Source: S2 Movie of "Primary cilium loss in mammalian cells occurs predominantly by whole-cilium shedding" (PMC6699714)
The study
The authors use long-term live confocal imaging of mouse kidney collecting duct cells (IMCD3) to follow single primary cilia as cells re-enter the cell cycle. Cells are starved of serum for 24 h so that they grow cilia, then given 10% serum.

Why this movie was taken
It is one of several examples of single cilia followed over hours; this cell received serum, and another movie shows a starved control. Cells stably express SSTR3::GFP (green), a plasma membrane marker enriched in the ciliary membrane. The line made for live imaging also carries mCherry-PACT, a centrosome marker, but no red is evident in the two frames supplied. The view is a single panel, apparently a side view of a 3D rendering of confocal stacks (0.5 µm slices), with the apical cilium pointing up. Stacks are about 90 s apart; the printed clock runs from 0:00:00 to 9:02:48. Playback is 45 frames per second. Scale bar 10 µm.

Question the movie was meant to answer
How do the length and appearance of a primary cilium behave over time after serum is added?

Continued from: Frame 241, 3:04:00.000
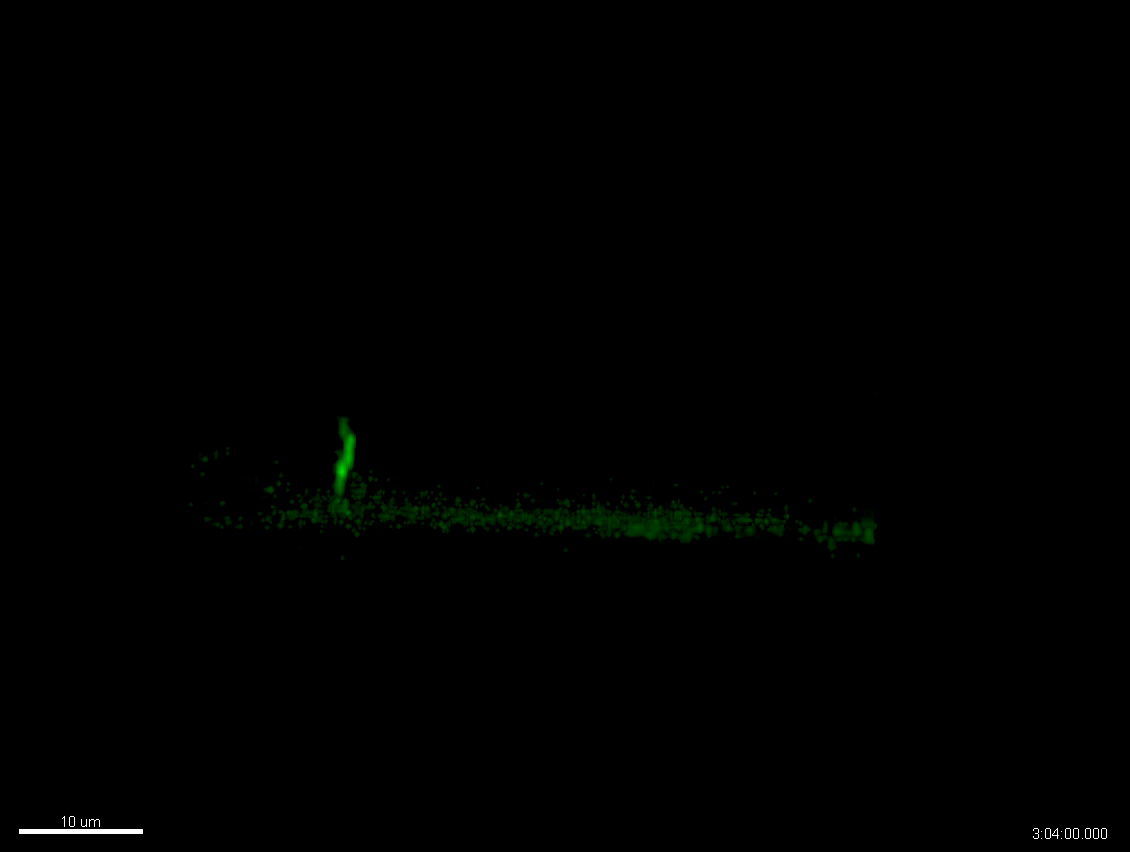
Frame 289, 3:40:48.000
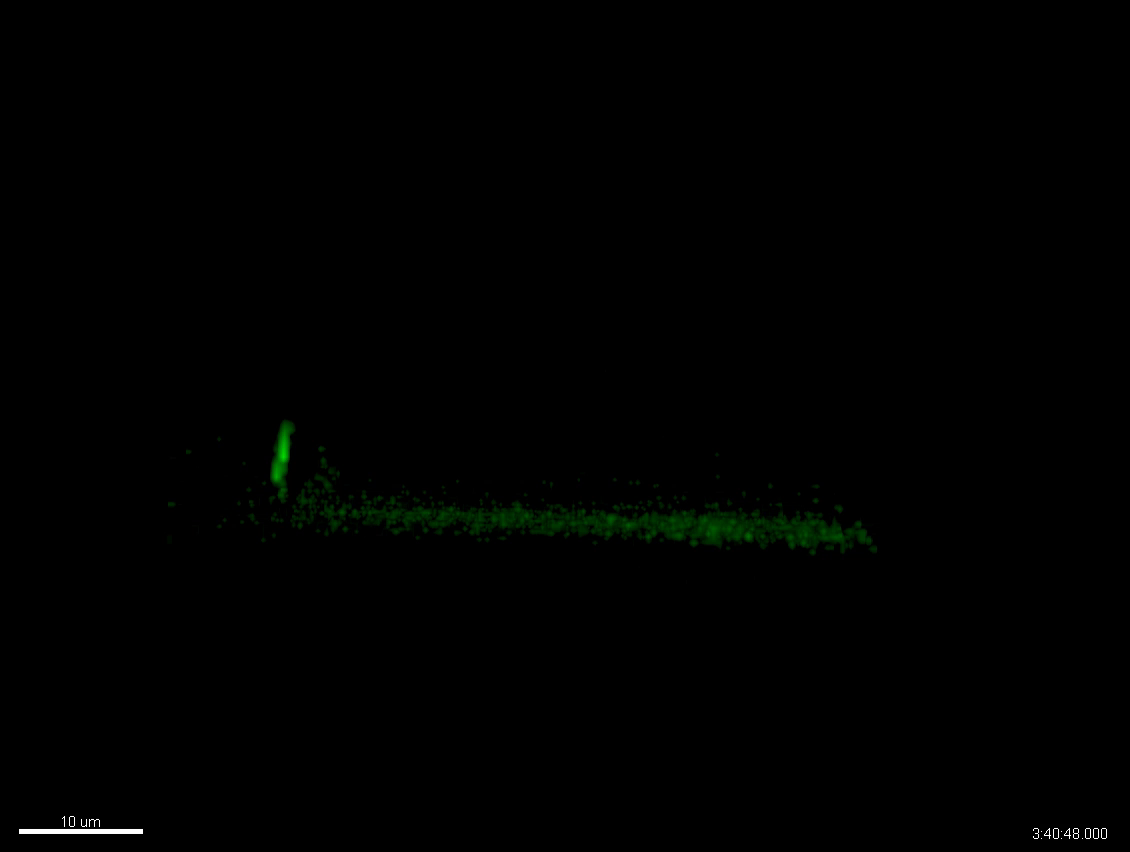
The cilium is still standing at 3:41, with no sign of severing, but its foot now often sits well above the bright layer. The SSTR3::GFP-marked shaft measures about 5-6 µm from 3:10 onward, against 6.5-7 µm at 3:04. Its tip stays at nearly the same height, whereas the foot is about 3 µm above the layer from 3:17 to 3:31, and a dim thread bridges the gap at 3:35 and now. A dim mound of reporter stands beside the foot, rising to about its height. In other cells of this study where mCherry-PACT is visible, the centrosome lies right at the foot of the bright shaft even when that foot is several micrometres above the cell's lower layer. The gap is therefore probably the cell body, with an apical membrane too weakly labelled to show well. If that surface has risen while the tip has not, the shaft has shortened somewhat; a receptor-poor membrane at the cilium's base is the alternative.

The base travels about 5 µm along the layer, steadily to 3:22, then more slowly with a brief reversal. The dim mound moves the same way after 3:16 while the far end of the layer stays put, so apical surface and basal body probably move together. The distal kink worsens at 3:10 and is gone by 3:16, another passive bend.

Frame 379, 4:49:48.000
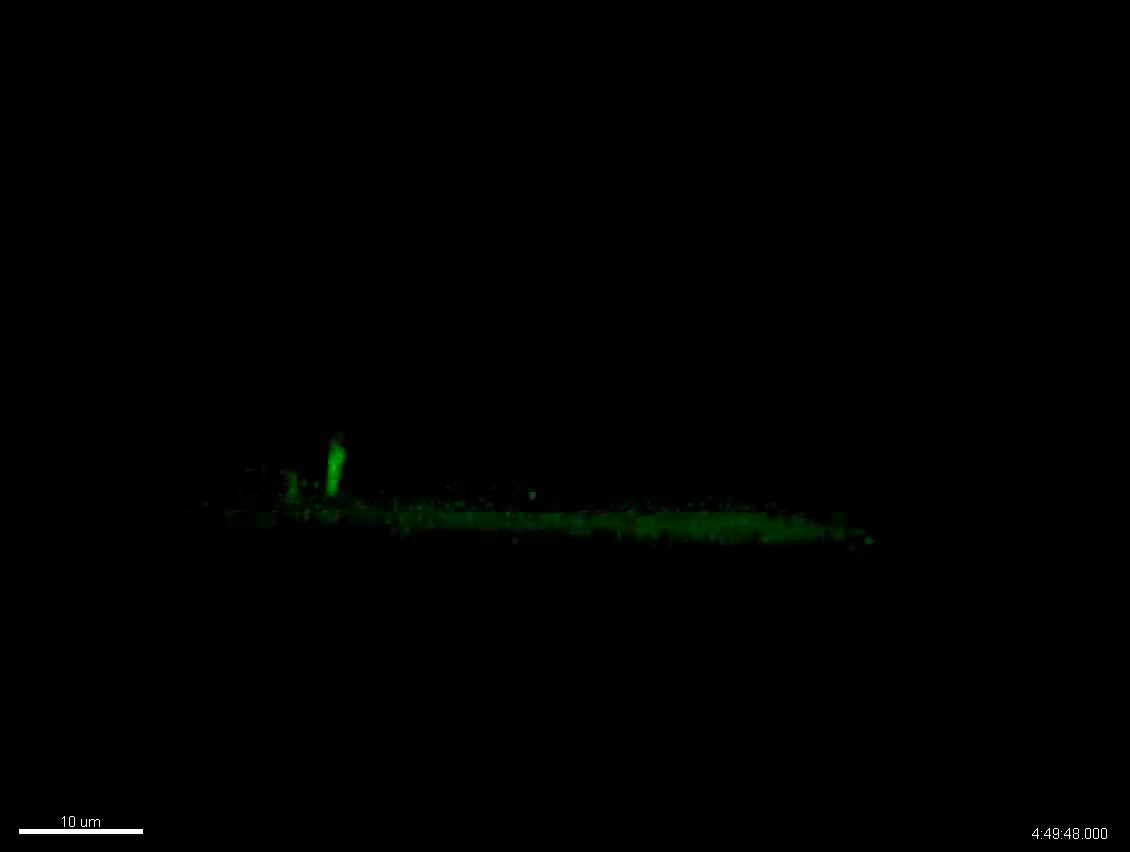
The cilium is still attached at 4:50, upright on the same spot of the cell for another 69 minutes, and slow shortening becomes somewhat more plausible. The SSTR3::GFP-marked shaft falls to about 4 µm at 3:53, recovers to about 5 µm by 4:14-4:27, and is roughly 4.5-5 µm now, against 5-6 µm in the previous interval. The tip sits over 1 µm lower than at about 4:20, as modest axoneme disassembly would predict. But the foot has dropped by nearly as much, closing the dim gap beneath it, while the shaft's length hardly changes. That late descent is better explained by the raised apical surface sinking and carrying the cilium down with it; tilt in depth could also contribute.

The base holds nearly still until 3:53, drifts about 2 µm by 4:27, then shifts over 2 µm more after 4:39, while the layer's far end stays put. Local movement of the basal body and its cortex is likely. A faint upright patch about 3 µm away is new; it could be a membrane fold.

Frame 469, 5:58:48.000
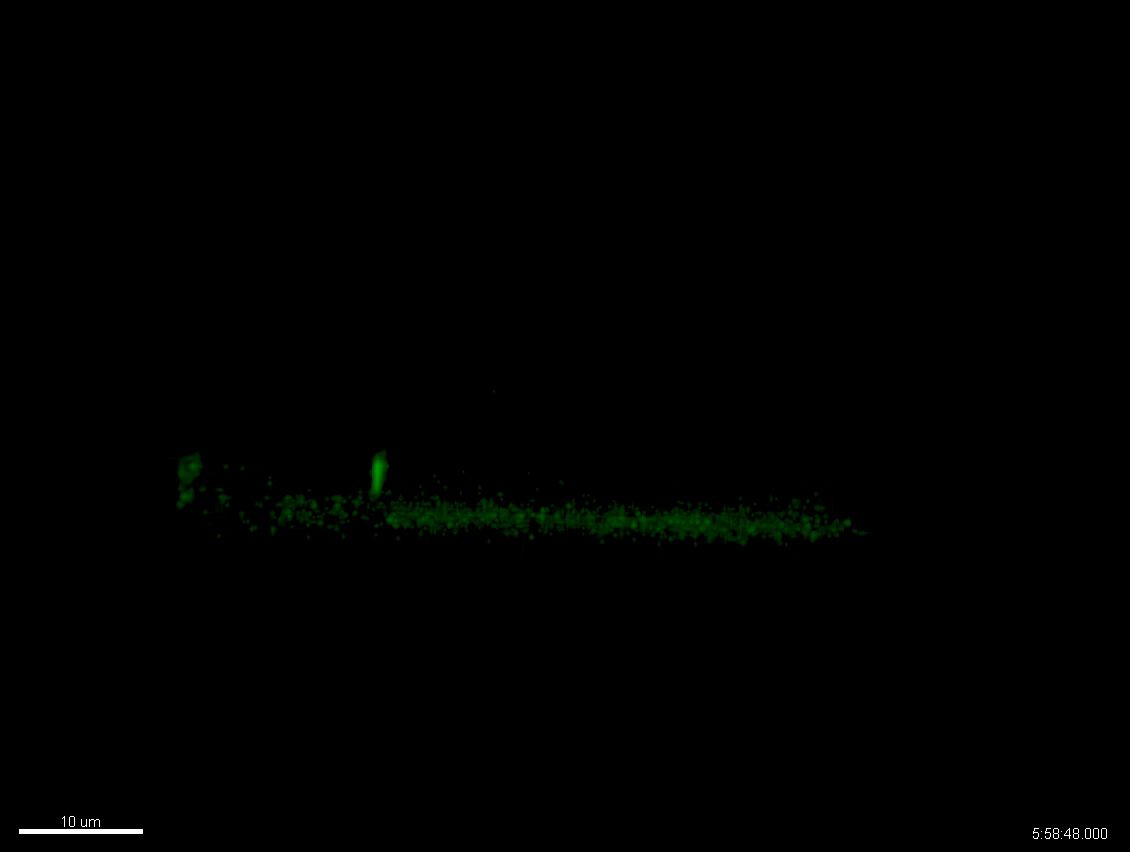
Slow resorption is now the better-supported reading: the cilium is still attached at 5:59, but its tip is coming down while its foot is not. The SSTR3::GFP-marked shaft measures about 5 µm at 5:00, about 4.5 µm from 5:13 to 5:46, and 3.5-4 µm now, the shortest yet. Since 5:25 the tip has dropped about 1 µm, while the shaft's lower end and the cell layer hold nearly level, so the apical sinking raised at 4:50 is a poor explanation. Axoneme disassembly from the tip probably outpaces assembly, although tilt in depth could still hide some length.

A round particle lies about 3 µm above the tip at 5:13, but the tip's height has not changed, so tip release is not supported.

The base moves back and forth by 1-2 µm, then about 3 µm farther into the layer after 5:46. The layer's far end barely shifts, suggesting local movement of the basal body and cortex. A raised patch at the near edge, present since 5:25, may be neighbouring membrane.

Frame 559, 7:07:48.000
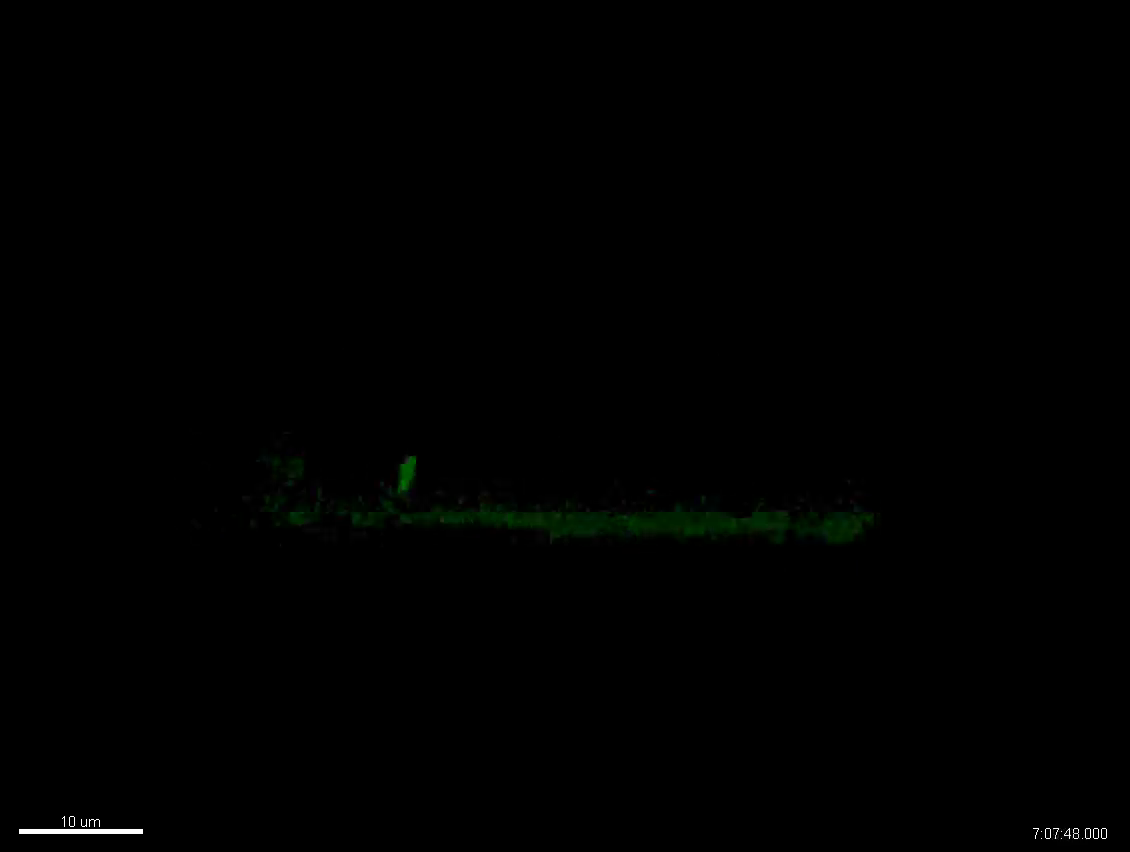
The cilium is still attached at 7:08 and about half its starting length or less, and it is now losing SSTR3::GFP signal as well. The shaft's peak signal falls by roughly a fifth in this interval, to about a third below its level before 5:20, while the layer beneath keeps its brightness. Receptor leaving the cilium or thinning of the shaft could cause this. Bleaching may add to it, since the cilium of a starved cell in this study also dims over hours.

Slow resorption remains the best reading, though length adds little further support. The shaft measures about 4 µm at 6:11-6:22, 3.4 µm at 6:32, 4.4 µm at 6:45 and 3-3.5 µm now. Its tip sinks slightly, rises and sinks again, which is more likely tilt or lost dim signal at its ends than fast axoneme regrowth. The foot is faint, but signal bridges it to the cell at 6:57, arguing against severing.

The base drifts about 1.5 µm toward the near edge by 6:32, then reverses by 3-4 µm by 6:57. The layer's far end shifts only about 1 µm with it, so local movement of the basal body and cortex probably adds to cell movement or drift. The raised near-edge patch becomes diffuse and ends about 5 µm closer to the cilium, perhaps as neighbouring membrane rearranges.

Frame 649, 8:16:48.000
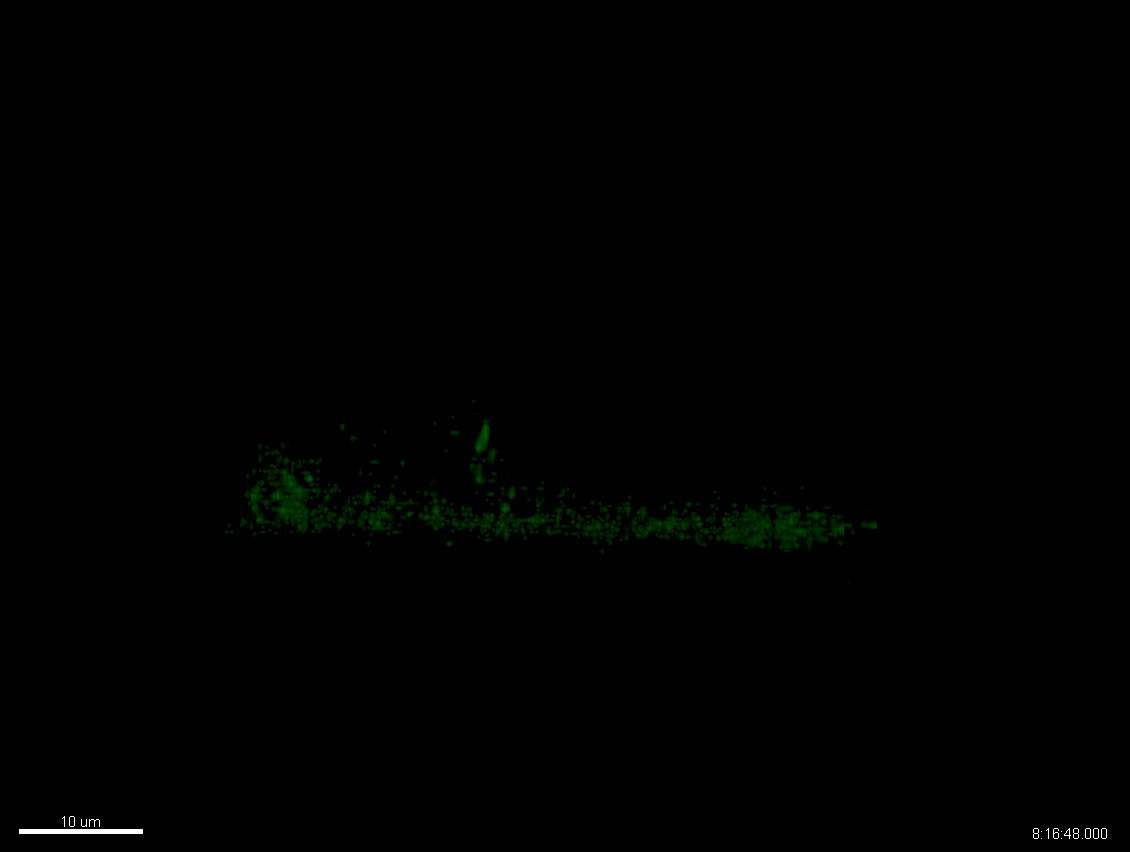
The cilium is being lifted rather than regrown. Its tip climbs about 3 µm above the level cell layer between 7:08 and 8:17, and its foot climbs by about 2.5 µm, ending nearly 5 µm up. The bright SSTR3::GFP shaft stays about 3-4 µm long throughout, so neither axoneme regrowth nor a large change of tilt is needed. The dim pieces and slopes beneath it probably belong to the raised flank of the cell it stands on; a bulging or rounding apical surface would lift the basal body this way. The lift hides any further resorption in tip height, but the length does not recover, and the shaft's peak signal falls by another quarter while the layer's falls much less.

The shaft looks broken at 7:54 but is continuous at 8:05. The bright top now sits above dim fragments, yet it has stayed over the same moving site for an hour, so severing is not supported.

After a brief 1-2 µm reversal, the cilium travels about 7 µm toward the layer's still far end. The raised near-edge patch moves faster, covering about 12 µm from 7:08 and meeting the cilium's foot near 7:52. This movement gathers raised membrane around the cilium, either from its own cell or from a neighbour. A second, denser mound appears at the near edge by about 7:44 and moves the same way, perhaps another cell shifting or rounding.

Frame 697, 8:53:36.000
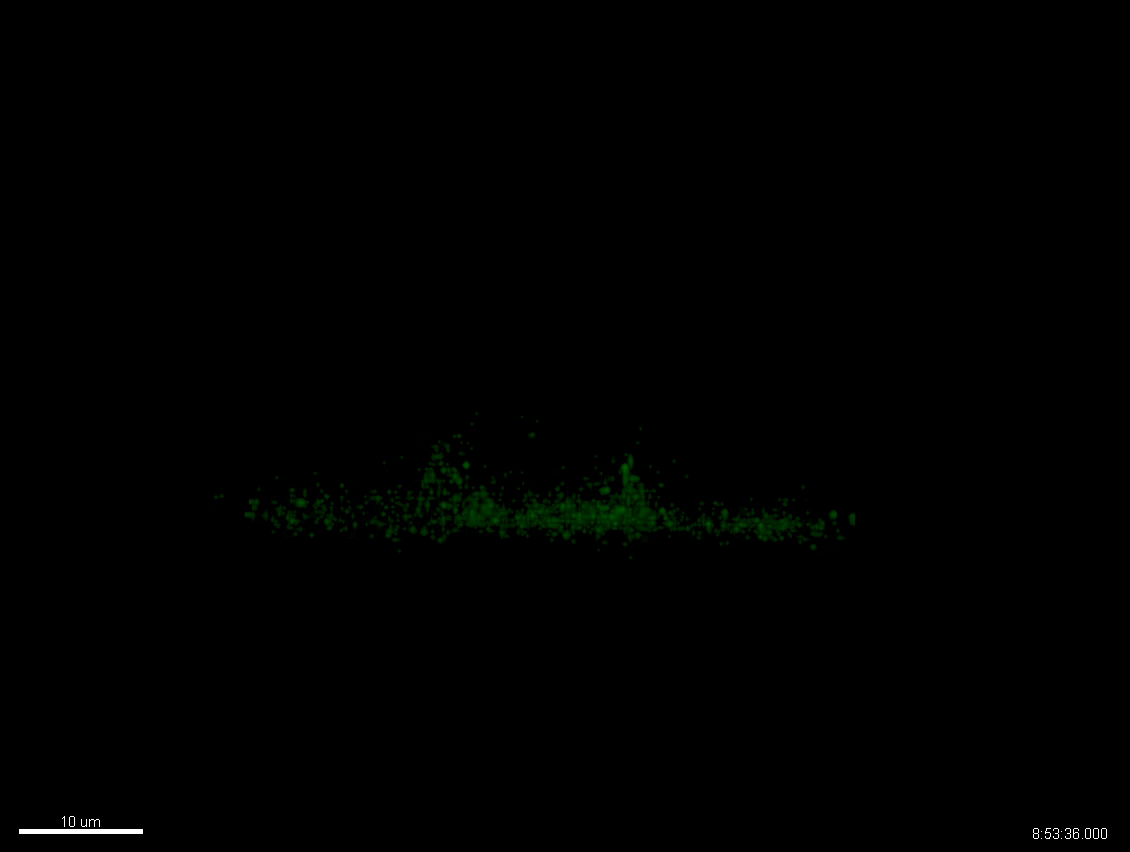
The cilium is now being lost, and its SSTR3::GFP signal dwindles almost in place rather than departing as an intact piece. The shaft is 2-3 µm long through 8:42, about 2 µm at 8:45-8:49, 1 µm at 8:50 and a dim speck at 8:52, with its top 9-11 µm above the layer from 8:42 onward. Its total signal drops by more than nine tenths from 8:39 to 8:52, and by 8:53 nothing is left there.

The piece looks detached, because it rises about 3 µm between 8:39 and 8:47 with only faint, scattered reporter beneath it. But a severed piece this small should drift away between stacks. In a shedding cell from this study, released membrane scatters over some 15 µm within a minute and is gone within about three. Here the piece holds its height for about eight minutes while moving along with the mounds below, so it is probably still tethered to a raised, dim surface. Rapid final shortening or membrane loss fits better than clean severing. Severing of a piece that stays stuck, or passage out of the imaged depth, remains possible.

A shaft about 2 µm tall stands at 8:53 on a low mound that has been forming nearby since 8:45. It could be the same cilium lowered as the cell changes shape, a retained stub or a membrane fold.

The near-edge mound and the cilium both travel toward the far end, fastest after 8:41, so shared cell movement or drift through the imaged volume is likely.

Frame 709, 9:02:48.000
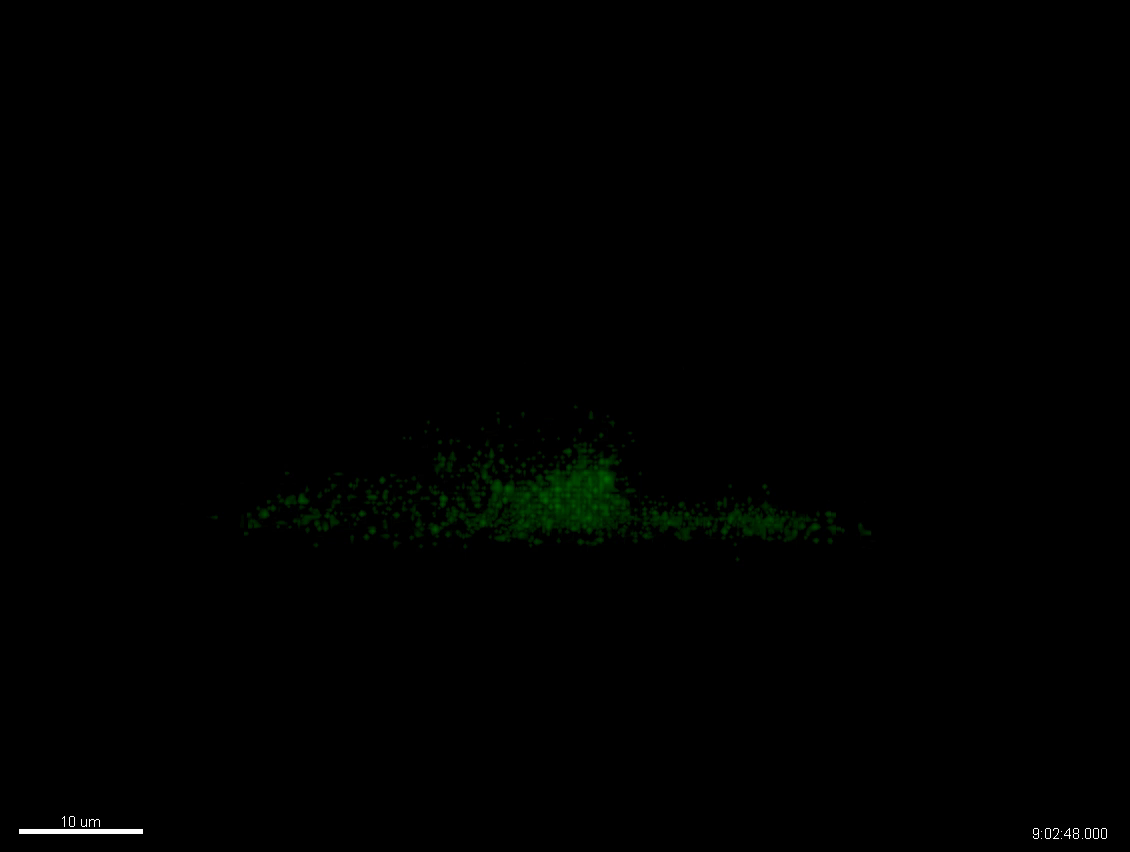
By the end of the record the cilium is no longer recognisable as a separate shaft. The 2 µm shaft seen at 8:53 shortens to a bright SSTR3::GFP patch by 8:55. That patch stays low and loses its contrast as the membrane around it rises into a dense mound, 4-5 µm above the layer by 9:00. A lowered cilium, retained stub or membrane fold is therefore probably being hidden or absorbed as the cell changes shape, perhaps by rounding for mitosis, though no DNA or spindle marker confirms this. The other raised patch sweeps toward this mound, spreads out and runs into its near side by the last view, so movement of neighbouring membrane contributes to the pile-up.

The distal piece that dwindled to a speck by 8:52 does not return, and no free fragment of comparable size is seen. Two round particles at 8:55 are gone by 8:56, and since one lies at the cell's lower edge, neither can be identified as ciliary.

Overall, this cilium persisted for hours, shortened slowly to less than half its starting length, and then was lost from view over roughly ten minutes. Rapid final resorption fits that ending best. Shedding between stacks, or a cilium lying flat within the mound, remains possible.

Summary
The quiescent kidney cell carries a primary cilium, a microtubule axoneme on the mother centriole sheathed in membrane that SSTR3::GFP marks. Transport along the axoneme balances assembly against loss. Serum pushes the cell toward division, which generally requires the centrioles to be freed.

The cilium starts at 7-8 µm and bends and kinks passively, reaching 8-9 µm between 1:24 and 1:44. The bright shaft then shortens irregularly to 5-6 µm by 3:41, 3.5-4 µm at 5:59 and 3-3.5 µm at 7:08, and its reporter signal dims from about 5:40. From about 7:10 the whole cilium is lifted some 2.5-3 µm on a dim, rising surface without regaining length. The remaining 2-3 µm dwindles to a speck between 8:39 and 8:52 while staying high above the layer. A 2 µm shaft then stands on a mound nearby, becomes a patch by 8:55 and is lost as the mound grows. The final frame shows no recognisable cilium.

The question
The movie answers this fairly well for one cell. After serum the cilium does not vanish soon: it shortens gradually over hours, with fluctuations, and then disappears within roughly ten minutes. The bright shaft loses on average about 0.01 µm per minute up to 8:45. The starved cell of the same study, measured in the same way, loses about 0.004 µm per minute, so shortening is faster here but not unique to serum. The ending favours rapid final resorption or membrane loss over clean severing, because the last piece shrinks and fades almost in place, whereas released membrane in a shedding cell of this study scatters and is gone within minutes. It is not proof: the base is dim, the centrosome is not visible, the cell could have moved partly out of the imaged depth, and the shaft on the mound could be the same cilium lowered. One cell cannot show that serum caused the loss.

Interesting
1. The cilium's base travels about 27 µm along the layer by 3:04 and 32 µm by about 3:45, then returns most of the way by 8:49. In the first hour and a half a bright region at the far end of the layer stays within about 3 µm while the cilium moves 10-12 µm, so uniform drift is unlikely then and the ciliated cell is probably migrating. Moderately sure. Nuclear and junction markers would test it.

2. The cilium is lifted before it is lost: raised membrane reaches its foot near 7:52, and mounds gather beneath it by 8:45. Loss may be coupled to mitotic rounding, or rounding may simply hide a stub. Low to moderate confidence. A DNA or cell-cycle reporter and visible mCherry-PACT would time loss against mitotic entry; a CDK1 inhibitor would test dependence.

3. The bright shaft's foot often sits several micrometres above the bright layer, notably around 3:20-3:40 and after 7:20. In sister movies the centrosome lies right at the shaft's foot, so the gap is probably cell body under a weakly labelled apical membrane rather than a break or a receptor-poor base. Moderate confidence. A second membrane marker and a transition-zone marker would settle it.

